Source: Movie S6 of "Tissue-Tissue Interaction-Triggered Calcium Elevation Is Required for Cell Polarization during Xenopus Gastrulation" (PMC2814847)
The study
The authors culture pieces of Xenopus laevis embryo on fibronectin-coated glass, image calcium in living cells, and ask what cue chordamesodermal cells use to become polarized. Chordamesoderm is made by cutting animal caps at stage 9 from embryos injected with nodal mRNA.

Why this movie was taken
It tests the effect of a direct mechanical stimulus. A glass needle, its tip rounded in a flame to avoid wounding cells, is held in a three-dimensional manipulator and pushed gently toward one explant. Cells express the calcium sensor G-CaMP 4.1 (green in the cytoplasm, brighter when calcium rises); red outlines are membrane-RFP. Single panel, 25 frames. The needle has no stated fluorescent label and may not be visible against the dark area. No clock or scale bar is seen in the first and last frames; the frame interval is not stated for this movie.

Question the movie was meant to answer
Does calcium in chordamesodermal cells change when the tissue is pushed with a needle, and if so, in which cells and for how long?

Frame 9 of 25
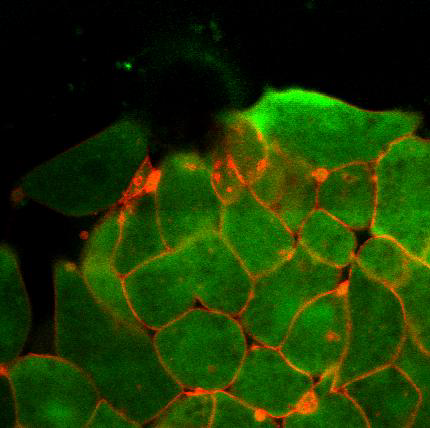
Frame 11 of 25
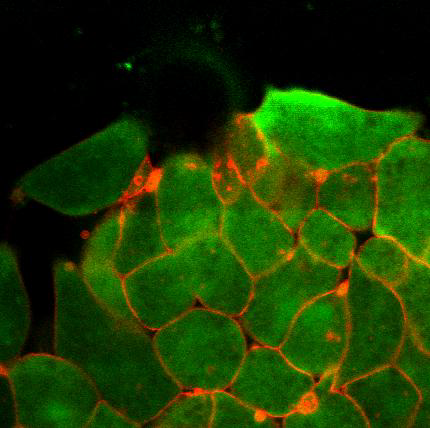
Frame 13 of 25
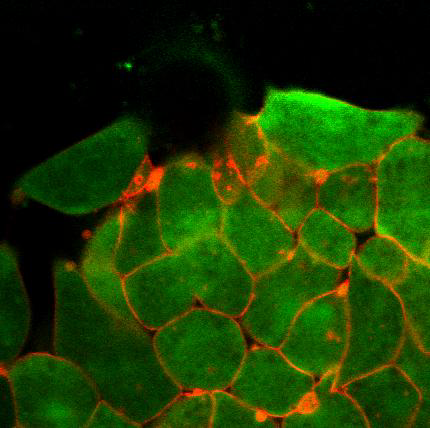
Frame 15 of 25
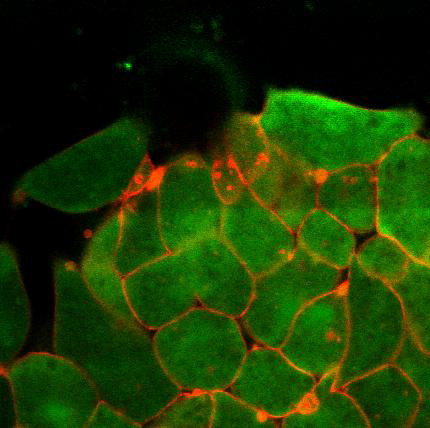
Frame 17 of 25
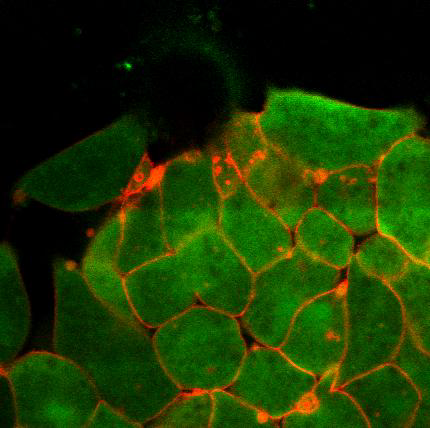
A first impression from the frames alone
Broad cell gives up its loaded-end protrusion while calcium is high and does not re-extend it. Seen: the pointed end reaches over the notch cell at frame 1 and is still diffuse over it at frame 9. It withdraws around frames 10-13 while the needle rim hardly moves. After the needle leaves, the corner stays back and the notch cell stays exposed at the free edge, although the front row otherwise rebounds. Inference: this is not purely elastic. Calcium-activated actomyosin, or loss of adhesion at the loaded end, may have retracted the protrusion, which would link the push to cell polarity. Passive release from under the needle is a rival.

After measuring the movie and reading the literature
Pushed edge cell gives way in two steps
In one frog embryo explant, one edge cell pushed by a blunt glass needle gave way at once and then, about 20 seconds later with the needle still, lost its last overlap with a neighbour just as its calcium peaked; whether calcium caused this was not tested.

This rests on one cell, one push and one explant, and no test of cause exists in these movies: calcium was not blocked, and myosin, adhesion and depth were not imaged.

What is seen. A broad marginal chordamesoderm cell starts with a thin pointed end over a small neighbour. After a blunt needle push the end is gone and the neighbour forms the free edge. The loss has two phases. When the needle arrives at frame 4 the edge jumps back (y=92: x=222 to 256) and half of the final gap opens in that single step. The cell body's calcium is unchanged then and the corner signal is no brighter than at frame 1. By frame 9, 77% of the gap exists, so the first reader dated only the end of the process.

The second phase is the interesting part. The needle stays within 1 px over frames 8-15, yet between frames 10 and 11 the last strand goes: 19 px by one threshold, 8 px by a relative threshold and by the red membrane. It coincides with the corner's calcium peak (183 against 89 just before contact).

Evidence on cause is mixed. No recoil of the neighbour or cell accompanies the step, although the same measure registers the needle's earlier step. This argues against a taut strand snapping and also against gross contraction; gentle peeling or local withdrawal remain. In the silicone movie S8, one large margin flash is followed by a small, temporary retreat, which favours a calcium link; but a smaller rise there goes with advance, and several retreats have no comparable flash. In S7 this cell's calcium rises again without retreat, a weak test because no end is left.

Persistence is short-term. S7 starts on S6's last frame, so it is the same explant, not a repeat. Needle-free follow-up is about 15 s at the interval inferred from Figure 4A.

I favour displacement and creep, then loss of the last hold. Pure elasticity is rejected over the time recorded. Calcium-driven withdrawal of the final strand is not excluded. A hidden tip is unlikely, since the gap stays empty after withdrawal.

Figure 4A pictures the loss; the passages read discuss only calcium. The nearest paper, von Dassow et al., found no mechanically induced contraction in this tissue and noted that wounding was not excluded here. A different small cell in S7 drops from 168 to 18, below its earlier 95, which suggests leakage. What is left as new is one edge time course.

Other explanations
1. Calcium-activated contraction withdraws the last strand (about 20%). FOR: coincidence with the peak, needle still; absence of recoil suits local withdrawal; in S8 one large margin flash (frame 28) is followed by about 10 px retreat over columns 300-345 at frame 29, recovering within a few frames. AGAINST: most of the S6 loss precedes the peak; no further retreat with the S7 rise (83 to 130) or the small frame-21 rise, though no end was left; no bulk motion of the cell; in S8 a smaller rise at frames 10-11 goes with advance, and retreats at frames 3, 7, 37, 41 and 43 lack a comparable flash; S8 brightness may bias the threshold.
2. End hidden or out of focus (about 10%). FOR: faint blurred red edge in frames 1-3 and local focus shift under load. AGAINST: wedge empty after withdrawal and in S7 frames 1-2.
3. Tip torn or cell wounded by sticking to glass (about 5%). FOR: a different small cell in S7 goes 95, 168, then 18, as if leaking sensor, though displacement may contribute. AGAINST: broad cell keeps its green (103 at frame 1, 106 at 25).
4. Fully elastic indentation: rejected over the time recorded, no rebound.
5. Tracking artefact: rejected, both channels agree.

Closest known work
PMC3011006 (opened, passages), nearest: von Dassow et al. 2010, micro-aspiration of gastrula Xenopus dorsal tissue. Finds linear viscoelastic creep and no mechanically induced contraction; comments that this needle experiment appears to show one explant, that wounding by adhesion to glass was not excluded, and that calcium times resemble induced contraction times. Same: organism, stage, loading, the question of contraction. Differs: tissue scale. Left as new: the time course of one loaded cell's free edge, with a late loss under a still needle.
PMC6560504 (opened, passages): mechanical stimulus to calcium to contraction coupling, Xenopus neural plate. Same: proposed link. Differs: apical area pulses, no poked free edge.
PMC12516192 (abstract only): lysate and nucleotides trigger transient contraction in Xenopus epithelium.
PMC8061695 (abstract only): review of irreversible cell shape change under stress.
PMC7029045 (abstract only): membrane disruption in one keratocyte raises calcium in neighbours.

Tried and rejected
Drift and saturation as causes. Green-threshold bias. Simple needle tracking was too coarse; ring template used, which detects the visible steps. Recoil test: none at frame 11, positive for the needle step at frame 8; matches at frame 4 were poor or at the search limit and are not used (first attempt failed). S8 edge in a fixed window hit its upper limit, repeated with a wider one, which still has some jumps. Far-edge outward shift 98 to 94 dropped: brightness moves a fixed threshold, and in S7 it followed needle holding. Front-row rebound was not clean because the needle hides it.

